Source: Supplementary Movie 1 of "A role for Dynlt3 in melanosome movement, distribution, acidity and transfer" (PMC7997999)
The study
The authors use immortalised melanocyte lines established from the skin of C57BL/6J mice, either wild-type or bcat* (expressing a stable, active mutant β-catenin), to study how melanosomes, the organelles that carry melanin, are moved and positioned inside the cell. They manually track single pigmented melanosomes in movies and compare the trajectories between conditions.

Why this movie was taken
It is the wild-type example; a companion movie shows bcat* cells. The cells are untreated and live, at 37 °C and 5% CO2. This is brightfield widefield imaging with a ×100 oil objective, with no fluorescent marker: pigmented melanosomes (mainly stage IV) are visible through their own melanin. Single panel, with a clock printed at top left running from 00:00 to 05:00 (min:s). One image was recorded every 0.5 s, 601 in total, although only about 301 frames of this file are distinct. Scale bar 20 µm; pixel size 0.16 µm.

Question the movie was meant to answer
How do pigmented melanosomes move within wild-type melanocytes over five minutes: how far, in which directions, and how continuously?

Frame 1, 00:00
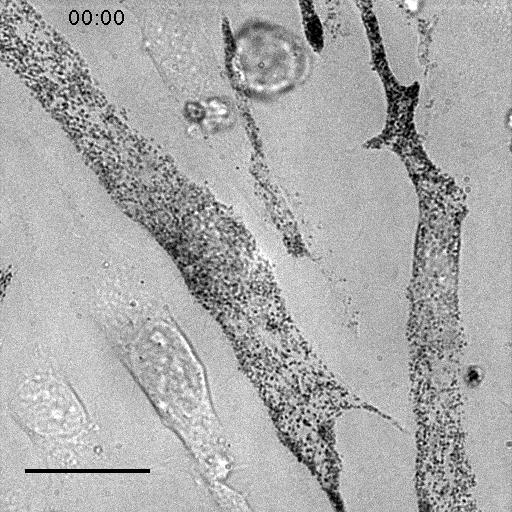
These wild-type melanocytes hold their pigment in hundreds of separate melanosomes, spread through the cytoplasm rather than gathered around the nucleus. Melanin absorbs light, so each mature organelle shows as a dark granule. In the broad diagonal cell they run from the cell body to both margins and, almost in single file, into a fine side branch. The neighbouring bipolar cell has a paler, sparser stretch, probably over its nucleus, while its narrow, branched process is packed so tightly that single organelles are hard to separate. Two cells at lower left carry little or no visible melanin, so pigment load varies within the line.

In other mouse melanocytes, dynein carries melanosomes inward along microtubules (PMC9586991). Rab27a and melanophilin recruit myosin Va, which moves them outward on dynamic actin and is needed to keep them dispersed (PMC4131108); whether kinesin-1 also carries them outward is disputed (PMC4316160, PMC5482976). In skin, dispersion supplies the dendrites from which keratinocytes receive pigment. A spread pattern could therefore reflect continual two-way traffic, local retention, or both, and one frame cannot distinguish them.

Five minutes of tracking will test how far melanosomes travel, whether they favour a direction, and how often they pause, giving the baseline for cells with active β-catenin. The sparsely filled processes and cell edges should be the easiest places to follow individual organelles.

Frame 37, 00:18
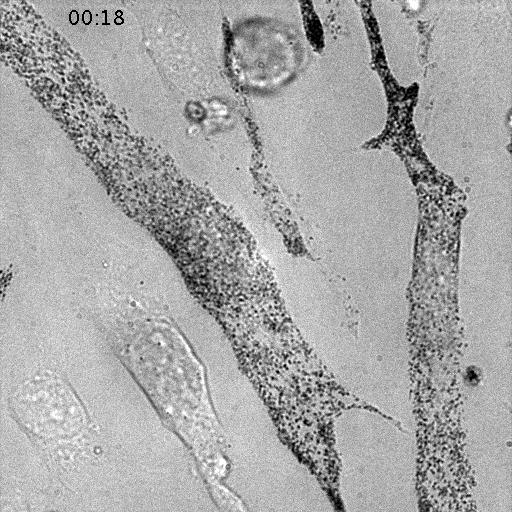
Over these 18 seconds most melanosomes barely travel: those that can be followed end about 0.2 µm from where they began, and only about 6% move more than 0.5 µm. Shifts toward and away from the cell body are about equally common, so the broad cell stays filled to both margins with no net sweep. Most organelles therefore behave as if held or crowded, with a minority moving. Granules that move fast through dense pigment are easily lost, so this picture favours the slow ones.

The clearest redistribution is in the bipolar cell. The neck between its branch point and its wider body already has a loose patch among the packed granules, and within about 8 seconds this opens into a distinct pale gap, which persists while the branches above stay full. Melanosomes have probably moved a few micrometres along the process or bunched beside the gap, perhaps carried by motors. A slight change in local cell thickness or focus could contribute, and the direction of travel is unresolved.

The larger pale cell contains a few dark specks, possibly isolated melanosomes, but they show no clear long run.

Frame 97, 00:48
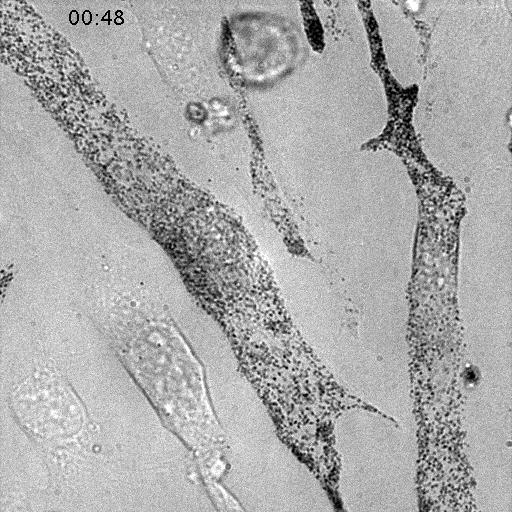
The melanosomes keep exchanging places locally, and the side branch of the broad cell begins to pull in. Its granule-bearing tip retreats by about 0.7 µm over these 30 seconds while the granules stay lined up inside, so the process itself is shortening as its cargo shifts.

In the bipolar cell the pale gap in the neck holds for most of the interval and then partly refills, leaving only small pale spots. It was therefore a short-lived fluctuation rather than the start of lasting clearance. Granules could have spread in from either side; their paths cannot be resolved.

In the broad cell, melanosomes stay sparse in part of the arm above the cell body. The dark block below the base of the side branch, present from the start, becomes somewhat denser. Of granules that can be followed in the two large cells, about one in seven shifts by more than 0.5 µm, mainly along the cell's long axis, as expected if microtubules or aligned actin guide them. Both margins and the side branch stay pigmented, so these wild-type cells reshuffle melanosomes without evident net inward or outward transport.

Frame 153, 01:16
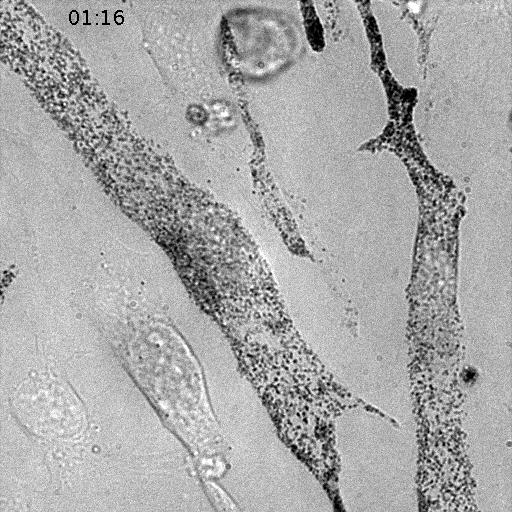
The wild-type cells keep redistributing melanosomes over short distances. In the broad cell, granules fill the sparse part of the arm above its cell body until they are almost evenly spread, so that thin stretch was temporary. The dark block below the base of the side branch stays dense, although single granules become easier to pick out within it. The denser band along one flank of the cell body also persists, so local crowding lasts in some places; thicker cytoplasm there could contribute.

Beside the slender process, a few isolated granules lie in very thin cytoplasm outside the dense pigment. One of them slips outward by about 1.6 µm in these 28 seconds while its neighbours hardly move, so neighbouring organelles differ greatly in how far they travel.

In the bipolar cell, melanosomes pack more solidly into one corner of the branch point, while those just below become easier to separate. Transport along the process followed by local retention could produce this.

The larger pale cell's angular flank becomes more smoothly curved, so cell shape also changes on this timescale. Even so, the pigmented cells show no net clearing of their margins or gathering at their centres: inward and outward shifts in the broad cell are equally frequent.

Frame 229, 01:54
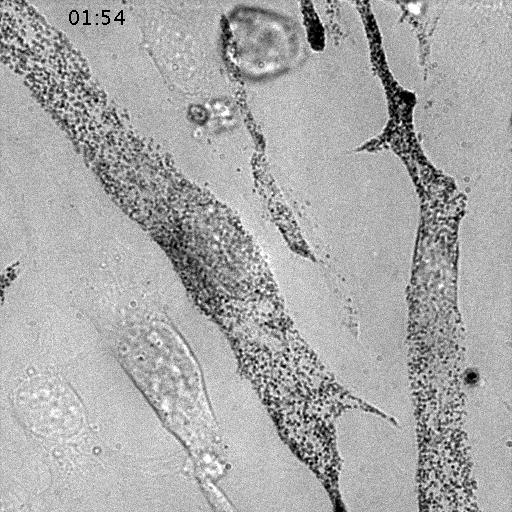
The wild-type melanocytes show that local pigment patterns can differ greatly in lifetime. In the bipolar cell, the clump at the branch-point corner persists for the full 38 seconds, grows and becomes rounder and more continuous with the packed process. Retention by crowding or by actin could hold it together, although a thicker corner would also look darker. The shoulder below stays well filled, but its outer edge breaks into small granule-filled lobes. In the broad cell, by contrast, the dark block below the base of the side branch begins to disperse.

The slender process keeps melanosomes at its kink and tip, but the kink looks pinched, so the process itself is narrowing. In the thin cytoplasm beside it, most granules that move go outward, past the tip of the dense pigment: a local directional bias absent from the large cells. They could be transported, or carried with the advancing sheet.

A pigmented process entering at the edge of the field advances by almost 1 µm with its granules behind it, and the bipolar cell's side spike tapers to a finer point. Process remodelling therefore accompanies organelle traffic. Neither large pigmented cell shows net aggregation or dispersion.

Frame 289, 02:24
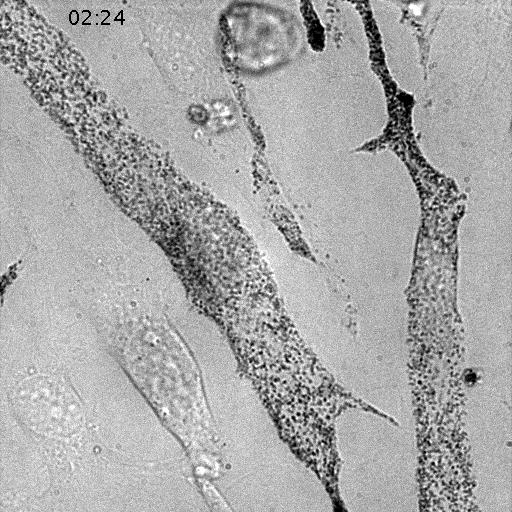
The clearest traffic is now in the slender process between the two pigmented cells, where the melanosomes separate into two groups. Granules first lay along most of the segment below the kink. From about halfway through the interval a pale gap widens midway, leaving one cluster just below the kink and another packed toward the tip. A faint cell edge still spans the gap, so the process has lost organelles there rather than broken. As the gap opens, the few clear movers on the kink side shift mostly toward the kink and those on the tip side shift outward, which suggests that granules left in both directions; the numbers are small and the motor is unknown.

In the broad cell's arm above the cell body, granules thin briefly and some line up along the cell's long axis, as expected if microtubules guide them, before the patch refills. The bipolar cell's branch-point clump persists and has become denser. The process at the edge of the field advances by another half micrometre. Neither large pigmented cell shows net aggregation or dispersion.

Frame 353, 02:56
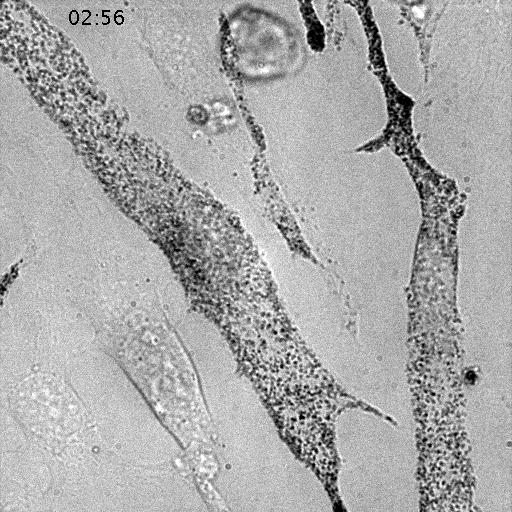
The melanosomes partly reverse the separation seen last time in the slender process. A loose scatter of granules now reaches into the pale gap below the kink, linking the cluster there to the tip group, although the stretch is still sparser than its neighbours. Refilling supports the earlier reading that the process was never severed. The few granules in the gap that moved clearly all went outward, so they probably came from the kink side.

In the broad cell's side branch, the outer granules gather into a compact group at the tip and leave a paler stretch behind them: melanosomes have moved outward along the branch and collected at its end. The opposite margin, below the flank band, pushes out a small granule-bearing projection toward the pale cell. The arm keeps its pigment, but one margin becomes more sharply notched; edge retraction or withdrawal of nearby melanosomes could explain this.

In the bipolar cell, granules crowd slightly more in the neck and outer shoulder, while the zone just beneath thins a little. The branch-point clump still holds. In the two large cells, reshuffling remains local, with no net inward or outward transport evident.

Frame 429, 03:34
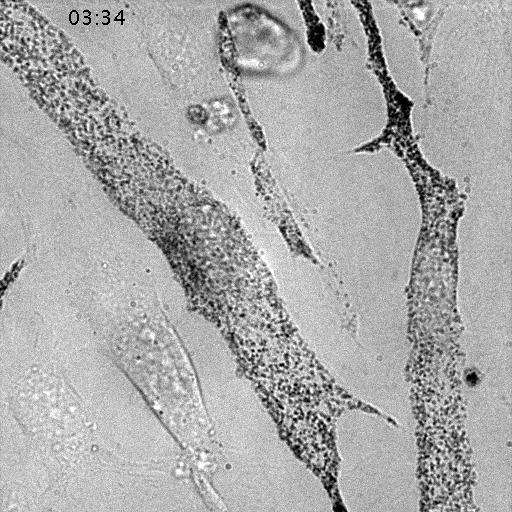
The melanosomes even out several patterns that looked distinct at the last note. In the broad cell's arm, the notched margin fills in gradually until only a shallow dip remains and granules reach it again. The notch was therefore mainly a brief change in cell edge or organelle position, not lasting retraction. At the base of that cell's side branch, granules occupy a previously paler wedge and the base looks broader; they may have entered from the cell body, although membrane widening could contribute. The granule group at the branch tip stays put.

In the bipolar cell, the crowded shoulder loosens slightly and granules spread into the zone beneath it, while the branch-point clump persists.

In the slender process the kink narrows to a thin pale neck almost free of granules. Below it they gather into a dark streak along one edge, its upper end creeping toward the neck; the stretch toward the tip cluster stays sparse. The narrowed neck may restrict passage. Beside this process, in the thin cytoplasm, all the clear movers still go outward, by up to about 1.4 µm.

Reshuffling in the two large cells remains local, with no net aggregation or dispersion evident.

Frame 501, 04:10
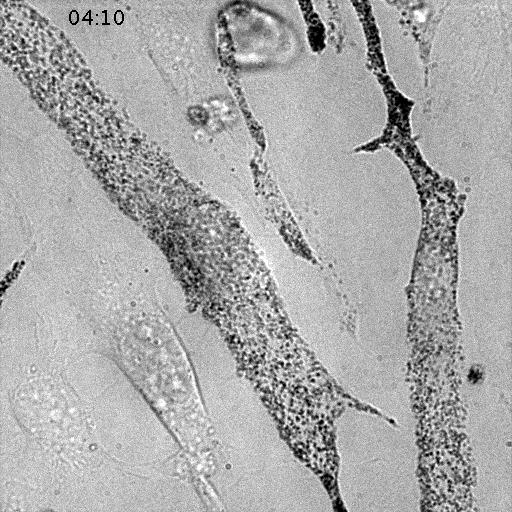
The melanosomes in the slender process stay divided by the narrowed kink. The granules just below it form a compact dark spot that persists through the interval, easing only slightly at the end, while the neck above stays thin and pale with no dark granule seen inside it. Above the neck, the clear movers all shift back toward the rest of that process. Passage may therefore be blocked, or merely rare over half a minute; faint edges still join the two sides, so continuity is likely.

In the broad cell, the base of the side branch becomes slimmer again, so its earlier broadening and filling was reversible. Membrane narrowing and return of granules to the cell body could both contribute. The tip keeps its granule group, separated by a pale stretch, so that accumulation outlasts the changes at the base. The small projection below the flank band holds several granules, and a fine strand runs from it to the pale cell, probably a filopodium or retraction fibre.

The bipolar cell's shoulder rounds into a granule-lined bulge, and the branch-point clump still persists with its corner drawn to a point. The large cells keep their overall spread, so this wild-type baseline remains local rearrangement without evident net transport.

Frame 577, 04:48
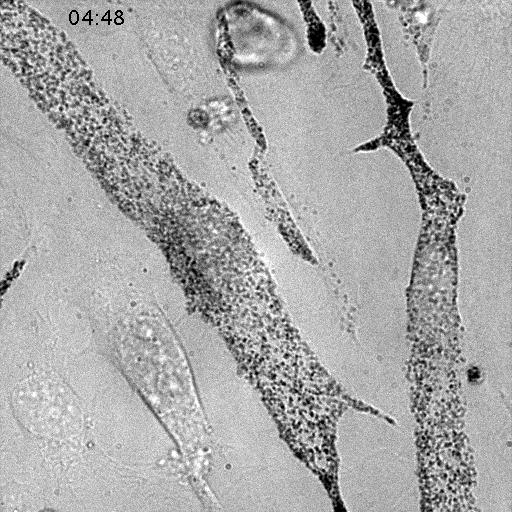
The melanosomes in the broad cell's arm open and then partly close another temporary clearing. Within about 20 seconds a paler patch appears in the arm above the cell body while granules crowd into a dense cluster beside it, near the margin; by the end the patch has partly refilled but the cluster remains. Local transport followed by retention could produce this. Granules at the base of the side branch also fall into short rows pointing into the branch, as expected if microtubules guide them, although chance alignment is possible in such a crowded field. The flank band persists.

In the slender process, granules below the kink become sparser, and the compact spot loosens into a small group of separate organelles beneath the pale neck, which still holds no dark granules. The tip cluster stays packed.

In the bipolar cell, the granule-lined bulge at the shoulder flattens into an angular corner, so that change was short-lived. The branch-point clump and its pointed corner still hold.

Near the end of the five minutes, both margins and processes remain pigmented. Wild-type traffic in the large cells therefore looks local, with a few long-lived accumulations. In this interval about one in six followed granules moved more than 0.5 µm.

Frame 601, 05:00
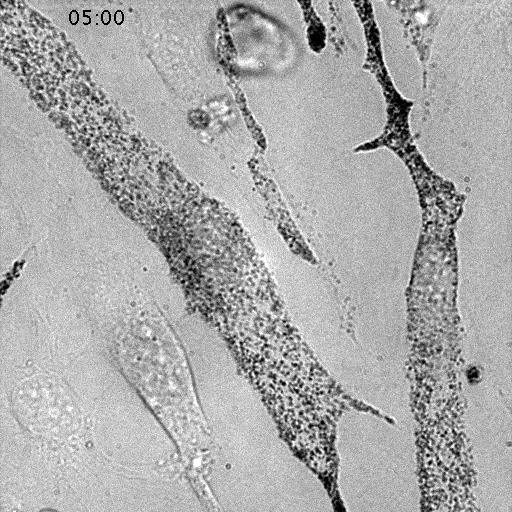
The melanosomes change little in the last 12 seconds: those that can be followed in the two large cells typically end within 0.15 µm of where they began, and shifts along the cell axis are about as often inward as outward. In the broad cell's arm above the cell body, the dense cluster near the margin persists as a short dark streak beside a slightly paler area, so the crowding there lasts beyond the refilling of the patch. Retention after short transport steps would fit, but thickness could contribute.

In the slender process, granules stay sparse below the kink, the tip cluster stays packed, and the pale neck still separates the two pigmented sides. The bipolar cell's branch-point clump persists, as do the broad cell's flank band and the granule group at the tip of its side branch.

Over five minutes, the two large wild-type cells show mostly local rearrangement without evident net aggregation or dispersion. Near balance between inward and outward movement, plus retention of many granules, could maintain this. The thin cytoplasm beside the slender process and the side branch are exceptions where granules moved outward, so balance across a cell can coexist with local directional bias.

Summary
These wild-type melanocytes keep hundreds of melanin-filled melanosomes dispersed to their margins and processes while rearranging them locally for five minutes. In the bipolar cell, a gap in the packed neck opened by about 00:08 and had partly refilled by 00:48. The broad cell's arm filled in between 00:48 and 01:16, and a patch there opened and partly closed again at about 04:15–04:48. In the slender process, granules split into two groups by 02:24 and partly rejoined by 02:56; by 03:34 its kink had narrowed to a pale neck that stayed almost free of granules.

Some accumulations lasted longer. The broad cell's flank band stayed dark, the bipolar cell's corner clump grew until about 02:24 and then held to 05:00, and granules collected at the side-branch tip from about 02:50. Cell edges were also remodelled: the side branch shortened, and a pigmented process at the field edge advanced about 2 µm. Not every displacement is organelle transport.

From other work, myosin Va on dynamic actin moves melanosomes outward against microtubule-based inward transport (PMC4131108). Such opposing forces plus crowding would probably give this pattern, but the movie identifies no motor.

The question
How far: granules that could be followed typically moved about 0.25 µm in 30 s; about one in ten exceeded 0.65 µm and about 2% exceeded 1 µm. In which directions: mostly along the cell's long axis, with inward and outward shifts nearly balanced in both large cells. The exception is the thin cytoplasm beside the slender process, where the three granules followed throughout moved outward by 1.9, 3.2 and 5.4 µm. How continuously: mostly little movement with occasional steps. Over 10 s, two thirds of followed granules moved less than 0.2 µm; the 5.4 µm traveller covered about 1.6 µm between 00:48 and 01:16 and then paused at 01:54–02:24. These values come from images 1 s apart, and granules moving fast through dense pigment are usually lost, so they favour slow organelles and cannot exclude brief fast runs.

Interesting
1. The slender process narrows at its kink, and from 03:34 to 05:00 its pigment is divided by a pale neck. In other melanocyte cultures, clusters of melanosomes are shed from dendrites (PMC7461560), so this could be an early step in shedding, or just a thin, temporarily empty neck. Low confidence; longer imaging with a membrane dye, and photobleaching a cytosolic marker on one side, would test continuity.

2. Granules form a sparse trail beside and beyond that process's tip. A faint tapering outline surrounds the far granules, and those beside the process advance outward, so they probably lie in a very thin cell extension rather than on the substrate. Whether motors carry them or they ride with the sheet is unknown; a membrane label with myosin Va or microtubule inhibition would test it.

3. The broad cell's side branch becomes straighter and thicker, and its granule-bearing part shortens by about 1 µm, mostly before 01:00, while outer granules move toward its tip. Retraction alone would not gather them there and leave a pale stretch behind. The movements are fairly certain, the mechanism a guess; actin and microtubule reporters with a myosin II inhibitor would test it.

